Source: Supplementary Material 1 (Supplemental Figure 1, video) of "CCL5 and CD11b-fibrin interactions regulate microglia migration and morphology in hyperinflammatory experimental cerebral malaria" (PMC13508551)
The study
The authors use mouse models of experimental cerebral malaria to study how microglia, T cells and monocytes migrate and become activated, and what chemokines, adhesion molecules and fibrin(ogen) do in this.

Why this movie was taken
It is part of the basic description of cells in the living infected brain. An anaesthetised IL-10 knockout CX3CR1-GFP CCR2-RFP reporter mouse, 7 days after Plasmodium chabaudi infection, was imaged by two-photon microscopy in the superficial cortex through a thinned-skull window. Green: CX3CR1-GFP, used to identify microglia. Red: CCR2-RFP, carried by some blood-derived leukocytes (monocyte-derived cells and T cells), and also Alexa Fluor 647-fibrinogen, injected intravenously 48 and 24 h earlier; both are shown in red. Yellow is red-green overlap. There is no separate vessel dye. Single panel, 122 frames; the printed clock runs from 00:00 to 06:01 min, about 3 s per frame. Scale bar 50 µm; field about 320 µm wide.

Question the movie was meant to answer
Where are the green and red cells relative to blood vessels, how does each behave over time, and where is the fibrinogen signal?

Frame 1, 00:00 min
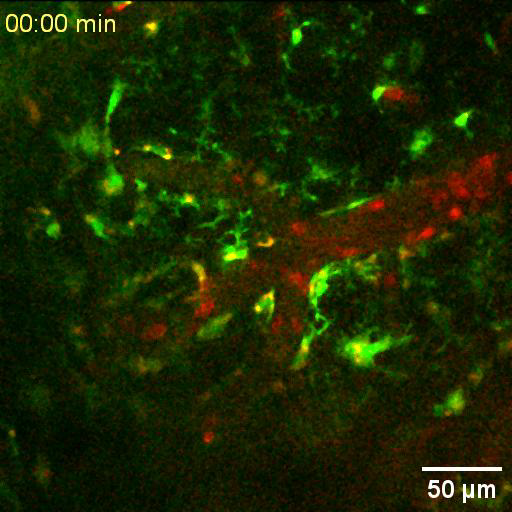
The superficial cortex here is a venule-rich tissue (vessel type inferred from width and branching) under malarial inflammation. Normally, endothelium keeps fibrinogen in the plasma, few leukocytes adhere, and ramified microglia survey the parenchyma with motile processes. In infected IL-10-deficient mice, unchecked cytokine responses are known to promote leukocyte adhesion, coagulation and barrier damage. The movie asks which cells stay put, which crawl or flow, and where fibrinogen lies.

Plasma fibrinogen probably outlines the lumen: a diffuse band crosses the cortex and seems to branch. Compact, rounded or elongated CCR2-RFP-type cells cluster within it and along its edges, consistent with monocytes or T cells held at the endothelium, though one frame cannot prove arrest. Faint streaks along the vessel axis may be cells carried by blood during the scan. Outside, some CX3CR1-GFP cells keep fine branches like surveying microglia, while others are thick-bodied with few processes, suggesting activation. Several hug the vessel, including a slender one along its wall, which could be a perivascular macrophage or patrolling monocyte instead. Cells with both signals could be monocyte-derived, macrophages that have taken up fibrinogen, or overlapping neighbours. Because RFP and fibrinogen share a display channel, bright spots cannot be called clots or leakage.

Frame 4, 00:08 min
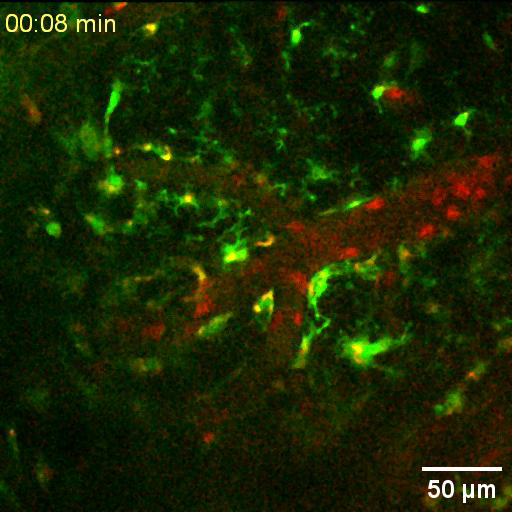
Several leukocytes are holding onto the vessel wall against blood flow. The CCR2-RFP-type cells on both edges of the band, including the one touching the slender CX3CR1-GFP cell, stay within about a micrometre of their starting points for 8 s. Free cells in venules usually cross a field this size within a second or so, and monocytes rolling in brain venules in another cerebral malaria model average roughly 5-23 µm/s (PMC4102563). This strengthens the earlier idea of arrest, probably through integrins binding endothelial ICAM-1 or VCAM-1. One exception is a cell in the side branch beside the curving CX3CR1-GFP cell: it shifts about 2-3 µm toward the main vessel, which may be the start of a crawl. Some held cells look rounder or more elongated from frame to frame, but slight tissue motion could do this. In the dense cluster farther along the main vessel, most cells overlap too closely to be followed one by one.

The diffuse, probably plasma fibrinogen signal still fills the branching lumen, with changing streaks that suggest continuing flow. CX3CR1-GFP cells keep their positions and main branches, as expected: microglial processes usually move only micrometres per minute.

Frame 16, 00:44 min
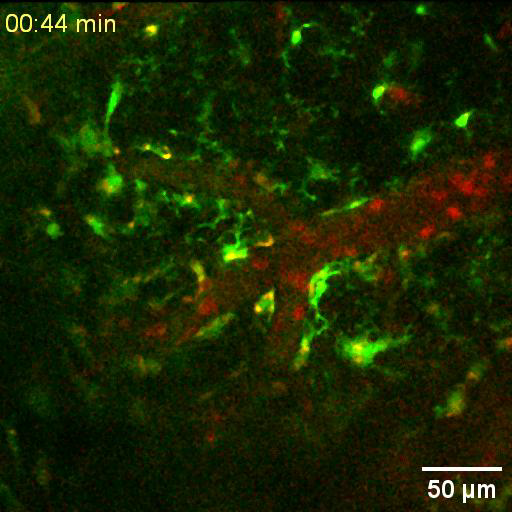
The arrest now looks firm. The CCR2-RFP-type leukocyte beside the slender CX3CR1-GFP cell, and two near the opposite wall, remain within about 1 µm of their starting points for 36 s more, past the 30 s used to call monocytes adherent in another cerebral malaria model (PMC4102563). Integrin bonds to endothelium probably hold them, though the movie cannot identify the ligand.

Adhesion is not uniform. The cell in the side branch crawls: it moves another 4-5 µm toward the main vessel, making about 7 µm since the start, mostly in the first half minute, while the cells around it stay put. Its early pace, near 15 µm/min, is close to the 12 µm/min reported for patrolling monocytes in small vessels (PMC5742122), which does not make it one. Another cell, by the junction, becomes fainter and more drawn out, either flattening on the wall or slipping partly out of focus. The dense cluster persists while most of its members cannot be matched, and flow direction is not established.

CX3CR1-GFP cells keep their bodies and main branches, with no visible movement toward the held leukocytes. The diffuse, probably plasma fibrinogen signal shows no spread into surrounding tissue, so no rapid new leak is evident, though older deposits remain possible.

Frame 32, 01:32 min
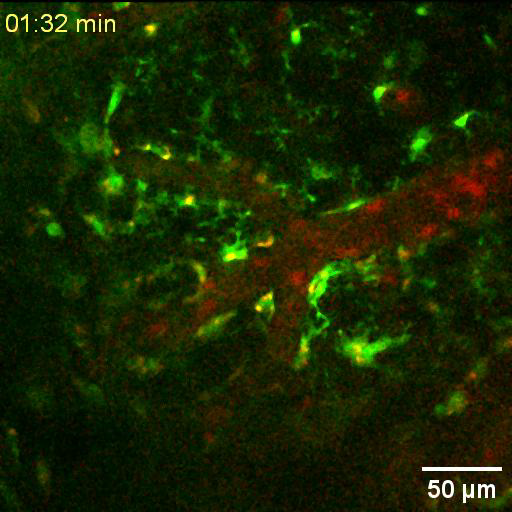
Stable adhesion still dominates: endothelium has now held some CCR2-RFP-type cells for about 90 s. The leukocyte touching the slender CX3CR1-GFP cell and the two near the opposite wall keep their places, and the cell at the junction stays put while looking more compact. This weakens the earlier idea that it was slipping away; it may have rounded up or come back into focus.

The side-branch cell pauses after its early crawl. It holds within 2-3 µm for most of the interval while losing signal step by step, and is hard to find by 01:32. A gradual fade fits a cell leaving the focal plane or bleaching better than abrupt release into flow, which should remove it between one frame and the next.

Away from the main vessel, another CCR2-RFP-type cell remains beside a CX3CR1-GFP cell, possibly held in a small vessel, though contact is unproven. Fine microglial branches fade and return, so focus shifts explain this better than retraction. Their bodies stay in place, and the presumed plasma fibrinogen shows no progressive spread into tissue.

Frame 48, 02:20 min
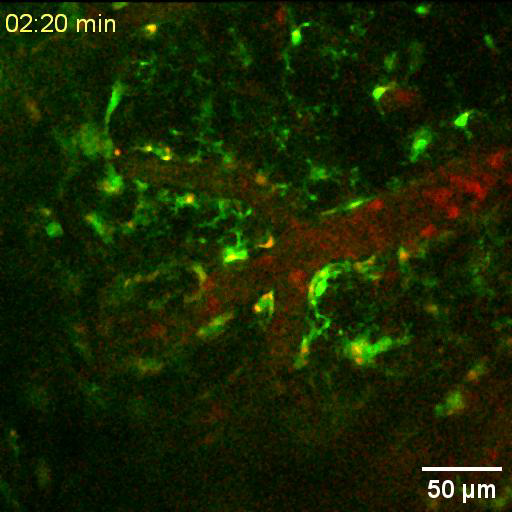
Firm arrest and slow crawling exist side by side on this endothelium. The CCR2-RFP-type cells touching the slender CX3CR1-GFP cell, at the junction and along the opposite wall stay within about 1-2 µm of their 01:32 positions. Meanwhile a fainter CCR2-RFP-type cell moves about 5 µm toward the confluence. It lies in the branch on the far side of the double-signal cell, along the opposite wall, and has now travelled 7-8 µm since the start. At about 7 µm/min it is far too slow for rolling, so it probably crawls by making and releasing integrin bonds. The outermost cell of the dense cluster also edges about 2-3 µm along its wall, away from the confluence. The cluster is therefore not all fixed, and exchange among its inner members cannot be excluded.

The slender CX3CR1-GFP cell has held its place along the wall for 140 s. Patrolling monocytes in small vessels move at about 12 µm/min (PMC5742122), so this favours a perivascular macrophage or vessel-associated microglia. The thick CX3CR1-GFP cell curving around the junction also keeps its body and main processes.

Faint patches within the lumen change between moments while the held cells remain, consistent with blood still passing them rather than complete blockage. The presumed plasma fibrinogen shows no progressive spread into tissue.

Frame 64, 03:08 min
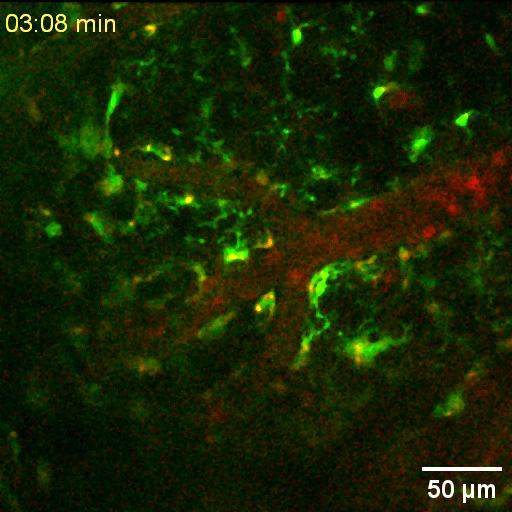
The endothelium keeps its hold on the same CCR2-RFP-type cells, now for just over three minutes, while a minority go on crawling. The cell touching the slender CX3CR1-GFP cell, the junction cell and the pair on the opposite wall remain within about 2 µm of their 02:20 positions. Their outlines flatten and round up again without net travel, so these cells give no evidence of crawling or crossing the wall. The faint crawler gains another 3-5 µm toward the confluence, and the outermost cell of the dense cluster another 2-3 µm away from it. Both have kept one heading, which suits directed crawling better than jitter.

The dense cluster otherwise stays in the same vessel stretch. Locally raised adhesion molecules or slower flow could retain cells there. Alternatively, the optical plane may graze the roof or floor of the vessel, so wall-bound cells seem to lie mid-lumen. An elongated spot appears for a single frame near the junction at 02:44, probably a cell passing in the blood.

CX3CR1-GFP cells, including the one curving around the junction, keep their bodies and main processes, showing no rapid recruitment toward held leukocytes. Presumed plasma fibrinogen still shows no new spread into tissue.

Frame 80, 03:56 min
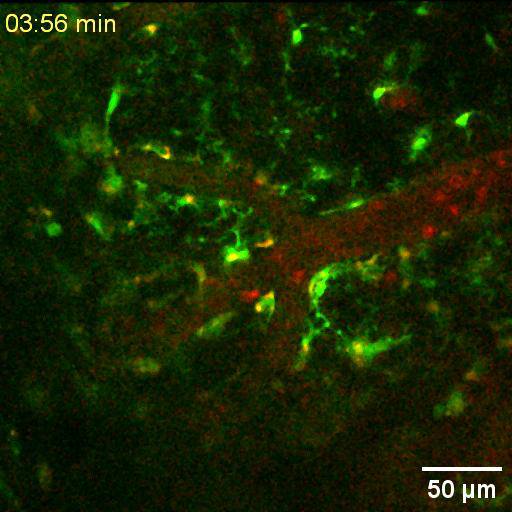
A leukocyte lets go of the dense cluster. A bright CCR2-RFP-type cell there is distinct at 03:44 and absent at 03:47, while the cells around it keep their places and brightness. A focus shift would dim the neighbours too, so abrupt detachment into the blood is the likeliest reading. Its bonds probably failed, though no adhesion molecule is visible. The loss leaves separate rounded cells around a darker centre, which supports a group of leukocytes rather than one continuous clot.

Other cells stay or creep. In the branch beside the double-signal cell, a CCR2-RFP-type cell that is faint at 03:08 brightens over some 40 s and shifts about 3 µm toward the main vessel. So gradual an appearance suggests a cell creeping into the focal plane more than one newly caught from flow. The faint crawler on the opposite wall of that branch moves another 2-4 µm. The cell touching the slender CX3CR1-GFP cell, the junction cell and the opposite-wall pair remain in place.

A faint beaded CX3CR1-GFP link between the curving cell and its thick neighbour is clearer, but focus could explain this. The presumed plasma fibrinogen still shows no new spread.

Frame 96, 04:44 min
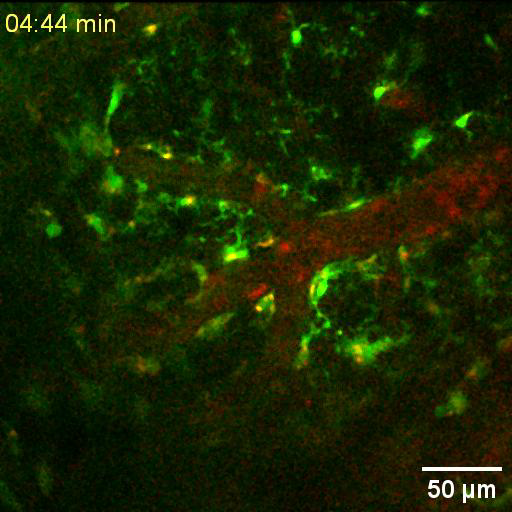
Crawling along the endothelium is now plain, while other leukocytes stay arrested. The CCR2-RFP-type cell in the branch beside the double-signal cell stretches along that branch and advances about 4 µm toward the main vessel; its double-signal neighbour stays put, so tissue drift is not the cause. The long-followed crawler on the opposite wall of the branch becomes sharper and reaches the branch mouth, moving about 7 µm in 48 s and some 18-20 µm since the start. That is near 8-9 µm/min, far slower than rolling and close to speeds reported for patrolling monocytes in small vessels (PMC5742122), probably through repeated integrin attachment and release. Slow drag by blood is possible, since flow direction is not established.

The cell touching the slender CX3CR1-GFP cell holds its place, though its signal is now less than half what it was at the start. Other held CCR2-RFP-type cells have also faded without moving, so bleaching or slight focus drift explains this better than release. The junction cell and an opposite-wall cell keep their positions through 04:35, then both dim by 04:44; a focus shift could explain this too. CX3CR1-GFP cell bodies stay in place, and presumed plasma fibrinogen shows no new spread.

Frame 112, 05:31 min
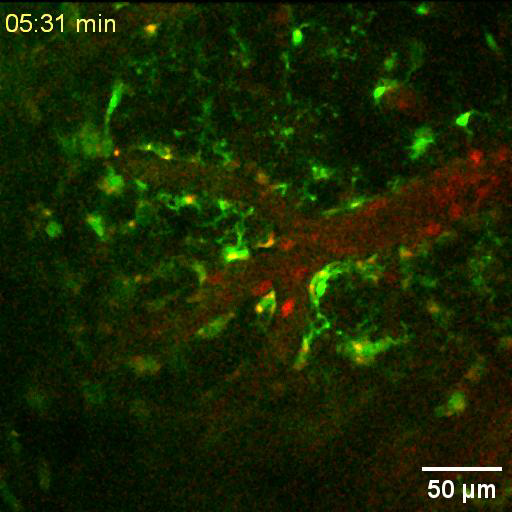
The inflamed endothelium appears to catch a leukocyte as it slows to a stop. A bright CCR2-RFP-type cell enters the branch between the double-signal cell and the curving CX3CR1-GFP cell at 05:04, moves about 4-5 µm by 05:07 and about 15 µm more toward the main vessel by 05:10, then stays put through 05:31. The faster step, near 5 µm/s, matches monocytes rolling in severely inflamed brain venules in another cerebral malaria model (4.7 µm/s; PMC4102563), so it fits slow rolling that ends in adhesion. In other inflamed venules, selectins slow leukocytes before activated integrins stop them; neither is shown here, and about 20 s is too short to call the arrest firm.

Not every contact lasts. Another bright CCR2-RFP-type cell appears beside a CX3CR1-GFP cell away from the main vessel at 04:53 and is gone soon after 05:04, a brief hold probably in a small vessel. A third becomes distinct at 05:22 on the wall of the main vessel near the dense cluster.

The elongated cell in the adjacent branch advances about 4 µm more toward the main vessel, while the crawler at its mouth slows. Rolling toward the main vessel suggests that the branches drain into it, as expected of venules. The junction cell and dimmed opposite-wall cell are distinct again near their old positions, favouring focus shift over detachment. CX3CR1-GFP bodies stay in place, and presumed plasma fibrinogen shows no new spread.

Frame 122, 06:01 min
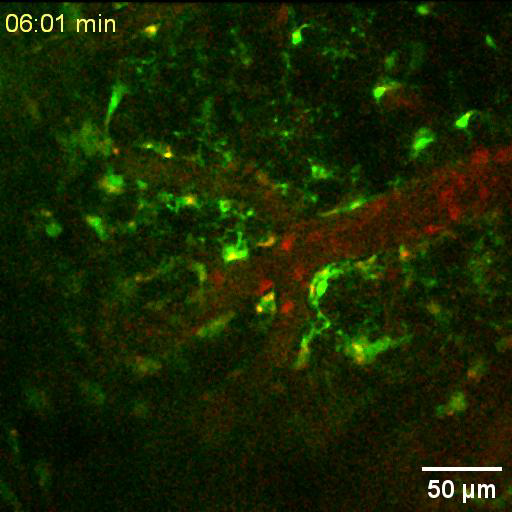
The endothelium has now arrested the newly caught CCR2-RFP-type cell: since stopping at 05:10 it has held within about a micrometre beside the double-signal cell for some 50 s, past the 30 s used to call monocytes adherent in another cerebral malaria model (PMC4102563). It grows dimmer, which need not mean release, because long-held cells have also faded in place. This supports the capture sequence proposed earlier, with integrins probably taking over from weaker tethers. The cell that arrived near the dense cluster at 05:22 also stays, edging about 3-4 µm along the wall away from the confluence. The elongated neighbour in the adjacent branch still creeps, about 2 µm in 30 s, while the crawler that reached the branch mouth has stopped.

Blood still carries other cells past them. A bright, stretched CCR2-RFP-type signal appears in the upper branch in one frame only, at 05:46, fitting a leukocyte in flow smeared by the scan. Complete blockage is therefore unlikely there.

The junction cell stays in place and the dense cluster persists, though most of its members cannot be matched. CX3CR1-GFP bodies and main processes have moved less than about a micrometre over six minutes, and the presumed plasma fibrinogen remains largely within the vessels; this cannot exclude older or slow leakage.

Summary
Inflamed endothelium holds most of the visible leukocytes, lets a minority crawl, and gains and loses a few while blood keeps moving. Integrin bonds probably do the holding, though no adhesion molecule is visible. From 00:00 to 06:01, CCR2-RFP-type cells beside the slender CX3CR1-GFP cell, at the junction and along the opposite wall stay within about 1-4 µm. They fade in place, so bleaching or slight focus drift is likelier than release. Crawling runs alongside from the start. One side-branch cell moves about 7 µm by 00:44, then fades. Another crawls some 23 µm to the confluence, and the outermost cell of the dense cluster moves about 12 µm farther along the main vessel.

Turnover is visible too. A cluster cell vanishes between 03:44 and 03:47, probably by detaching. One cell enters a branch at 05:04, moves at up to about 5 µm/s, stops by 05:10 and stays, fitting rolling followed by arrest. Another settles near the cluster at 05:22, and one pauses beside a CX3CR1-GFP cell only from 04:53 to about 05:04. A single-frame streak at 05:46 suggests continuing flow.

CX3CR1-GFP bodies and main processes barely move, so held leukocytes provoke no visible rapid microglial recruitment. Presumed plasma fibrinogen stays mostly within the vessel outline.

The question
The movie answers partly. CCR2-RFP-type cells lie mainly within or against the vessel; most that can be followed are arrested, several crawl, and single cells are seen to arrive (05:04-05:10) or leave (03:44-03:47). None is seen to cross the wall, in line with the intravascular CD4 T cells and monocytes found earlier in this model (PMC5987620). CX3CR1-GFP cells, ramified or thick-bodied, lie in the parenchyma and beside vessels and stay in place. Those along the wall could be perivascular macrophages.

Fibrinogen is less certain. The diffuse luminal signal is probably plasma fibrinogen and shows no new spread, but RFP shares its display and there is no separate vessel dye. Clots, wall deposits and older leakage cannot be identified, nor can monocytes be told from T cells. Double-signal spots inside CX3CR1-GFP cells are the best candidates for fibrinogen that has been taken up: the paper's companion movie shows what looks like the same junction cell and describes it as an activated microglia with fibrin(ogen) uptake.

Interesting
First, the crawlers that can be followed all head the same way, along the branches to the confluence or onward along the main vessel, and the rolling cell goes that way too. If this is downstream, it matters for identity, because T cells elsewhere prefer to crawl against flow over short distances while patrolling monocytes go either way (PMC5742122). Confidence is moderate for the shared heading and low for cell type. Flow measured by line scan, with T-cell and monocyte reporters, would test it.

Second, arrested and crawling cells share the same wall, and a long-held cluster cell can leave within 3 s. Adhesion here may be reversible, with cells differing in integrin state. Confidence is moderate for the behaviour, low for the cause. Longer imaging with acute LFA-1 or VLA-4 blockade would show whether release rises or crawling stops.

Third, several CX3CR1-GFP cells keep double-signal spots in the same places for six minutes. In earlier work on this model, 89% of microglia in infected mice carried labelled fibrin(ogen), against 27% in uninfected mice (PMC10636186). Uptake before this recording is therefore plausible, with moderate confidence; overlap, autofluorescence or RFP remain possible. Spectrally separated Alexa 647 and RFP, RFP-negative mice and lysosomal CD68 staining would test it.

